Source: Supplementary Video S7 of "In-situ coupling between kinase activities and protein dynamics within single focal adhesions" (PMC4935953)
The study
The authors target FRET biosensors for the kinases Src and FAK to focal adhesions (FAs) in MDA-MB-231 human breast cancer cells, film the cells adhering to fibronectin-coated glass, track single FAs and compare kinase activity with FA structure over time.

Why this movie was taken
It is a single-FA example from cells with the FAK biosensor (FAT-FAK), followed over the FA's lifespan; no inhibitor is mentioned. Both panels show part of the same cell in grey (YPet fluorescence of the biosensor), with one tracked FA coloured. Left, "Ratio": colour gives the average ECFP/FRET ratio in that FA, which reports FAK activity. Right, "Intensity": colour gives the total YPet intensity of that FA, used as a measure of FA assembly. Cold colours are low, hot colours high. Widefield microscopy, 100x objective. The printed clock runs from 0.0 to 15.1 min over 11 frames (about 1.5 min apart on average). No scale bar in the movie.

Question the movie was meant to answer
How do FAK activity and biosensor intensity change over time in a single FA, and how are the two changes timed relative to each other?

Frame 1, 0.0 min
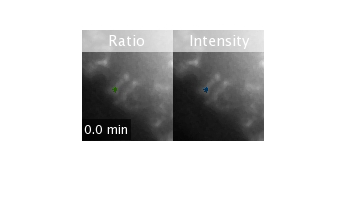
The tracked focal adhesion is at an early, sparsely built stage: a small patch at the cell margin, facing bare fibronectin-coated glass, with total YPet in the low range while its ECFP/FRET ratio is already intermediate. Brighter neighbouring streaks run inward from the edge, as expected of more elongated adhesions pulled along actin bundles, though actin is not labelled here.

In such adhesions, integrins bind fibronectin outside the cell and recruit talin, paxillin and vinculin inside, linking the matrix to contractile actin. FAK docks through its FAT domain, largely on paxillin; integrin clustering promotes its phosphorylation at Tyr397, creating a site for Src, and the pair's signalling influences both adhesion growth and turnover. The biosensor borrows the FAT domain to reach the same place. When FAK phosphorylates its substrate peptide, which carries the Tyr397 sequence, the sensor's SH2 domain binds it, the fluorophores separate and ECFP/FRET rises (PMC12494029). Ratio therefore reports activity per sensor, whereas total YPet reports how much sensor has accumulated, a proxy for assembly.

The movie asks whether activity leads, follows or accompanies assembly. One frame cannot give direction. The ratio scale has no printed values, so intermediate here is only relative; it does not show how much FAK is active in absolute terms. With so few pixels and a diffuse cytoplasmic background, that starting ratio is also uncertain.

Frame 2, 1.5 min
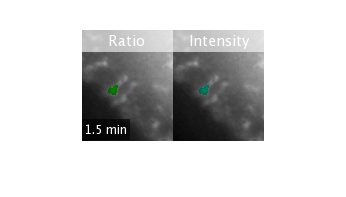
The focal adhesion is assembling quickly: within 1.5 min its footprint expands several-fold, both toward the cell margin and inward along the adjoining streak, and total YPet climbs from low toward the middle of the scale. Integrin clusters are probably recruiting paxillin and other docking sites that retain the FAT-anchored sensor. Total YPet sums over area, so much of the rise reflects spread, and some could come from the tracking outline taking in part of the neighbouring streak.

FAK activity per sensor does not rise with this growth; the ratio stays intermediate, perhaps slightly lower. New sensor must therefore be phosphorylated to about the same average level as the sensor already there, or slightly less if recruitment outpaces phosphorylation. The small initial patch makes that dip uncertain.

The cell edge beside the adhesion has also moved outward and a neighbouring adhesion has brightened, which fits local protrusion with new attachment to fibronectin.

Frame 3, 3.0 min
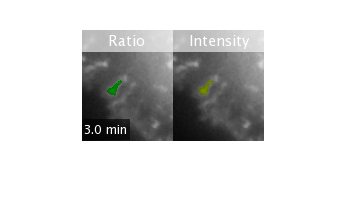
The focal adhesion keeps assembling, now mainly by elongating: its broad outer end stays almost in place near the cell margin while a narrow tail extends inward, and total YPet climbs past the middle of the scale. That polarity fits maturation along a contractile actin bundle, where myosin pull probably stretches talin and exposes vinculin-binding sites, stabilising the plaque. The tail, however, covers a streak already visible at 1.5 min, so part of the gain is probably existing adhesion material merging into the tracked outline rather than fresh recruitment.

FAK activity per sensor remains intermediate, with no clear change. Across two steps of growth, then, assembly has risen without a matching rise in average activity; the total amount of phosphorylated sensor has probably grown roughly with the structure. Any activity peak must come later, if at all.

Next to it, the margin has pushed out in small lobes and a neighbouring adhesion has thinned into a streak, so local protrusion and adhesion remodelling continue.

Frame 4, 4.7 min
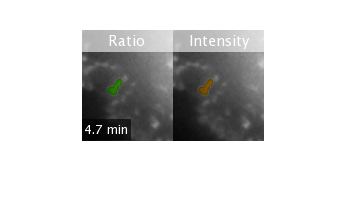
The focal adhesion is still assembling, but now by thickening rather than lengthening: its inner tail widens while the outer foot stays almost in place, and total YPet moves into the upper part of the scale. A stationary outer end suggests the plaque is firmly coupled to fibronectin, with new docking sites probably added along the tail, where actin tension would act. The footprint grows by roughly a fifth, while the adhesion stands out only slightly more from the cytoplasm around it, so added area probably explains much of the gain.

Average FAK activity rises for the first time, by about as much as it dipped between 0.0 and 1.5 min, so it has only returned to its starting, intermediate level. This step could be noise; if it persists, activity would be following assembly here rather than leading it.

Nearby adhesions behave differently over the same interval. The streaks beside the tracked one break into weaker spots, and the bright one farther along the margin gives way to a thin, beaded arc. Local turnover therefore seems to accompany this adhesion's growth, which argues against a cell-wide rise in sensor signal.

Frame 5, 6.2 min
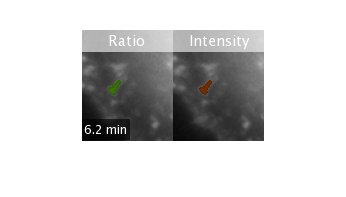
The focal adhesion's sensor readout keeps climbing although the plaque itself does not grow: its outline contracts by about a quarter, mainly because the tail slims, yet total YPet moves toward the top of the scale. Reinforcement under tension could pack more docking sites into a smaller plaque, but the adhesion does not stand out any more strongly from the cytoplasm around it than at 4.7 min, so selective packing is not visible. Cytoplasmic sensor overhead, which widefield also collects, or the way the total was computed, may contribute to the rise.

Average FAK activity edges up again and now exceeds its starting level. Two rises in a row make noise less likely and favour activity trailing assembly, though it is still intermediate and well behind the YPet climb.

The margin has advanced past the adhesion's outer foot, leaving it farther inside the cell. Around it, the beaded arc has given way to a compact wedge and separate patches, while several small inner spots fade, so adhesion remodelling remains local.

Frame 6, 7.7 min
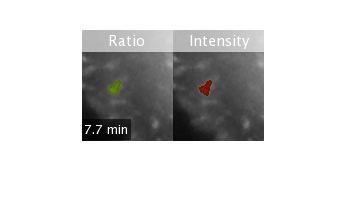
The focal adhesion is still gaining material while FAK activity per sensor continues to climb behind it: total YPet reaches the high end of the scale, and the ratio makes its third consecutive rise, a small one like the last, to about two-thirds of its scale. The rise therefore looks like a real trend, with activity lagging assembly. One possibility is that sensor already docked keeps being phosphorylated as clustered FAK and Src activate each other, or that phosphatases lose ground. Acceptor bleaching could also raise ECFP/FRET, though this adhesion's growing YPet signal gives it little support.

The adhesion's outer body broadens into a wedge while the inner tip stays in place, and the outline regains the area it lost by 6.2 min. Its contrast with the surrounding cytoplasm is unchanged, so lateral growth is the visible source of the gain.

The compact wedge beside its inner end has largely dispersed within this interval, and other nearby patches dim, while the margin barely moves. A slight focus shift could contribute, but a distant bright spot persists, so selective disassembly is more likely, with this adhesion outlasting its neighbours.

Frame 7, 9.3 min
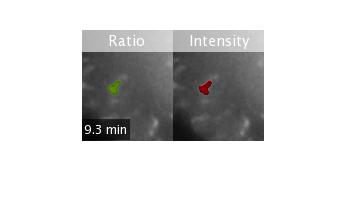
The focal adhesion reads out slightly more sensor, with total YPet now at the top of its scale, while the rise in FAK activity per sensor stalls: the ratio stays near two-thirds of its scale with no clear change. Whether activity will climb again or has levelled off is open. The average level of sensor phosphorylation is at least holding steady as the plaque completes its growth.

The outline is slightly smaller, and its inner flank becomes notched between outer body and tail, so last interval's lateral growth has not continued. The adhesion and the cytoplasm around it brighten together, leaving its contrast unchanged. The small gain may therefore include sensor in the overlying cell body, and denser packing of the plaque is only a guess. A faint patch brightens just beyond the inner tip, perhaps plaque forming along the same axis.

The margin protrudes again, and a streak consolidates just behind it, while a more distant bright spot elongates inside the cell and the patch inward of the adhesion fades. New assembly thus accompanies local turnover.

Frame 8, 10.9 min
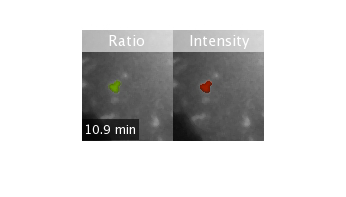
The focal adhesion has passed its assembly peak, at least for now: total YPet steps down for the first time, though it stays high. The visible loss is at the outer end, which recedes inward and loses its lower corner while the inner tip holds its place, leaving a more compact adhesion with a shorter, thicker neck. Docking sites are probably being released at the margin-facing side, but one step could still be fluctuation or a change in outlining. The cytoplasm around the adhesion brightens over the same interval, so a general dimming does not explain the drop.

FAK activity per sensor does not change detectably as the structure shrinks. It has now held the same level since 7.7 min, so the turn from growth to loss begins on an activity plateau, not during a rise. In other cells FAK-Src signalling promotes adhesion turnover (PMC2270904), and the activity already reached could be enough to help loosen this plaque, but timing alone cannot show cause.

The margin stops advancing. The patch beyond the inner tip condenses into a small bright spot and the streak behind the edge becomes more compact, while the elongated distant adhesion loses its outer part, so remodelling remains local.

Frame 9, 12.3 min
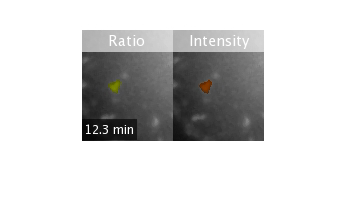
The focal adhesion continues to lose sensor without shrinking: total YPet falls a second time, by a step like the last, while the outline stays about the same size and its neck fills in to leave a triangle. A second drop makes a real assembly peak near 9.3 min more likely. Docking sites, and the sensor with them, may be leaving faster than they are replaced. The surrounding cytoplasm dims in about the same proportion, however, so thinner cell overhead or bleaching could account for much of this drop.

FAK activity per sensor leaves its plateau and rises, to about three-quarters of its scale, so the two readouts now diverge. This fits activity peaking after assembly and possibly promoting turnover, although acceptor bleaching is harder to dismiss now that YPet is falling.

The margin advances again as a broad, thin sheet with a faint rim, probably a lamellipodium pushed by actin polymerisation. The streak behind it holds its place and stands out more from its surroundings, while the spots flanking the tracked adhesion fade, so the change is not the same for every adhesion.

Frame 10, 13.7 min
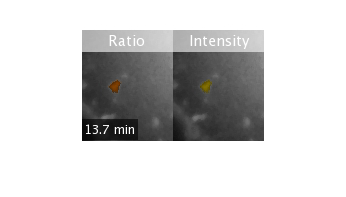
The focal adhesion is now losing sensor faster, while FAK activity per sensor makes its largest rise so far. Total YPet makes its third consecutive and largest fall, though it remains in the upper part of the scale, and the ratio climbs above it, so the two readouts have crossed. The outline shrinks by about a seventh, and the plaque stays about as bright relative to its surroundings as before, so loss of area is the clearest sign of disassembly here; whether the plaque also thins is uncertain. Either FAK signalling is intensifying and helping to loosen the plaque, or less phosphorylated sensor leaves first and enriches what remains; the ratio cannot separate these.

The streak behind the margin stays bright, which argues against uniform bleaching as the main cause of the YPet loss. The distant adhesion fades, while the spot beyond the inner tip is faint but little changed, so turnover reaches some neighbours and not others.

The margin's thin sheet now ends in a brighter, thicker band beside darker bare substrate, probably a ruffle or partial retraction.

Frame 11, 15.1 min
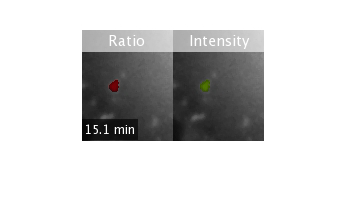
The focal adhesion keeps disassembling while FAK activity per sensor reaches its highest level of the movie: total YPet falls a fourth time, to near its 3.0 min level, as the ratio jumps to the top. The outline rounds off, its inner flank recedes and it loses about a tenth of its area. The plaque dims together with the cytoplasm around it, so thinning of the plaque itself cannot be told from thinner cell overhead or bleaching.

Over this lifespan, assembly peaks near 9.3 min. Activity climbs modestly during growth, from 3.0 to 7.7 min, holds level through the assembly peak, and makes about two-thirds of its climb afterwards, as YPet falls. Its maximum trails by at least about 6 min, and since the last frame is the highest, the true peak may come later. FAK-Src signalling probably helps release docking sites, as turnover studies in other cells suggest (PMC2270904), but selective loss of less phosphorylated sensor, acceptor bleaching or a larger cytoplasmic share of the signal could also contribute.

The spot beyond the inner tip and the distant adhesion weaken further, while the streak behind the margin persists. The thick marginal band fades beside dark substrate, consistent with a ruffle subsiding or the edge withdrawing.

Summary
Focal adhesions couple integrins bound to fibronectin with contractile actin through talin, paxillin and vinculin. The biosensor docks there through its FAT domain, so total YPet tracks accumulated sensor and ECFP/FRET tracks FAK activity per sensor. The tracked adhesion begins at 0.0 min as a small patch at the cell margin, with low YPet and intermediate activity. It spreads and elongates until about 4.7 min, partly over an existing streak. Total YPet then climbs on to a peak near 9.3 min without lasting growth in area or in contrast with the surrounding cytoplasm. The margin advances meanwhile, leaving the adhesion farther inside the cell. Activity dips slightly and is lowest at 1.5 to 3.0 min, creeps up to 7.7 min and stays level to 10.9 min. From 10.9 min YPet falls, first as the outer end recedes, then with further loss of area and a dimming shared with the surroundings; activity rises from 12.3 min to the top of its scale at 15.1 min. The adhesion is then only partly disassembled, with YPet near its 3.0 min level. Neighbouring adhesions form, fade or persist on their own schedules.

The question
The movie answers this partly. In this adhesion, assembly leads and FAK activity follows. YPet passes half of its scale between 1.5 and 3.0 min, whereas the ratio is halfway from its lowest to its highest level only at about 12.5 min, a lag of roughly 10 min if the colour scales are linear. About a third of the activity rise comes during growth (3.0 to 7.7 min) and the rest while YPet falls. The YPet peak is near 9.3 min and the highest ratio is in the last frame, so the lag between peaks is at least about 6 min, but its true length is unknown. The order is not general: in the study's other FAK example, an adhesion followed during assembly (Video S4), the ratio rises with YPet and reaches its top at 9.4 min, before YPet does at 14.6 min. In fibroblasts on micropillars, the same sensor design showed FAK activation preceding growth in adhesion area by about 21 s (PMC12494029), too short to see here. The scales carry no values, and acceptor bleaching and background remain unresolved.

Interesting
First, activity stays level while YPet turns from rise to fall, and climbs only afterwards. FAK may intensify as the plaque loosens, or less phosphorylated sensor may leave first. In the study's inhibitor example (Video S6), the ratio is at the bottom of its scale after PF228 and YPet then climbs to its maximum at 49.2 min, which fits FAK activity restraining adhesion build-up. Confidence in a causal role here is low. Photobleaching recovery of the sensor and a non-phosphorylatable version, imaged identically, would help.

Second, disassembly begins after the margin has passed the adhesion, and the outer end recedes first (10.9 min), while a newer streak closer to the margin persists to 15.1 min and stands out increasingly. Distance from the edge, or age, may set turnover. Confidence is moderate for the pattern, low for the mechanism. Tracking many adhesions by age and edge distance, with labelled actin and microtubules, would test it.

Third, total YPet rises from 4.7 to 9.3 min although the adhesion does not become larger or brighter relative to the cytoplasm beside it. Some of that late assembly may be sensor in the overlying cell, or come from how the total was computed, so the peak time may be less exact than it looks. Confidence is moderate. TIRF imaging of paxillin beside the sensor, with local background subtracted, would check it.

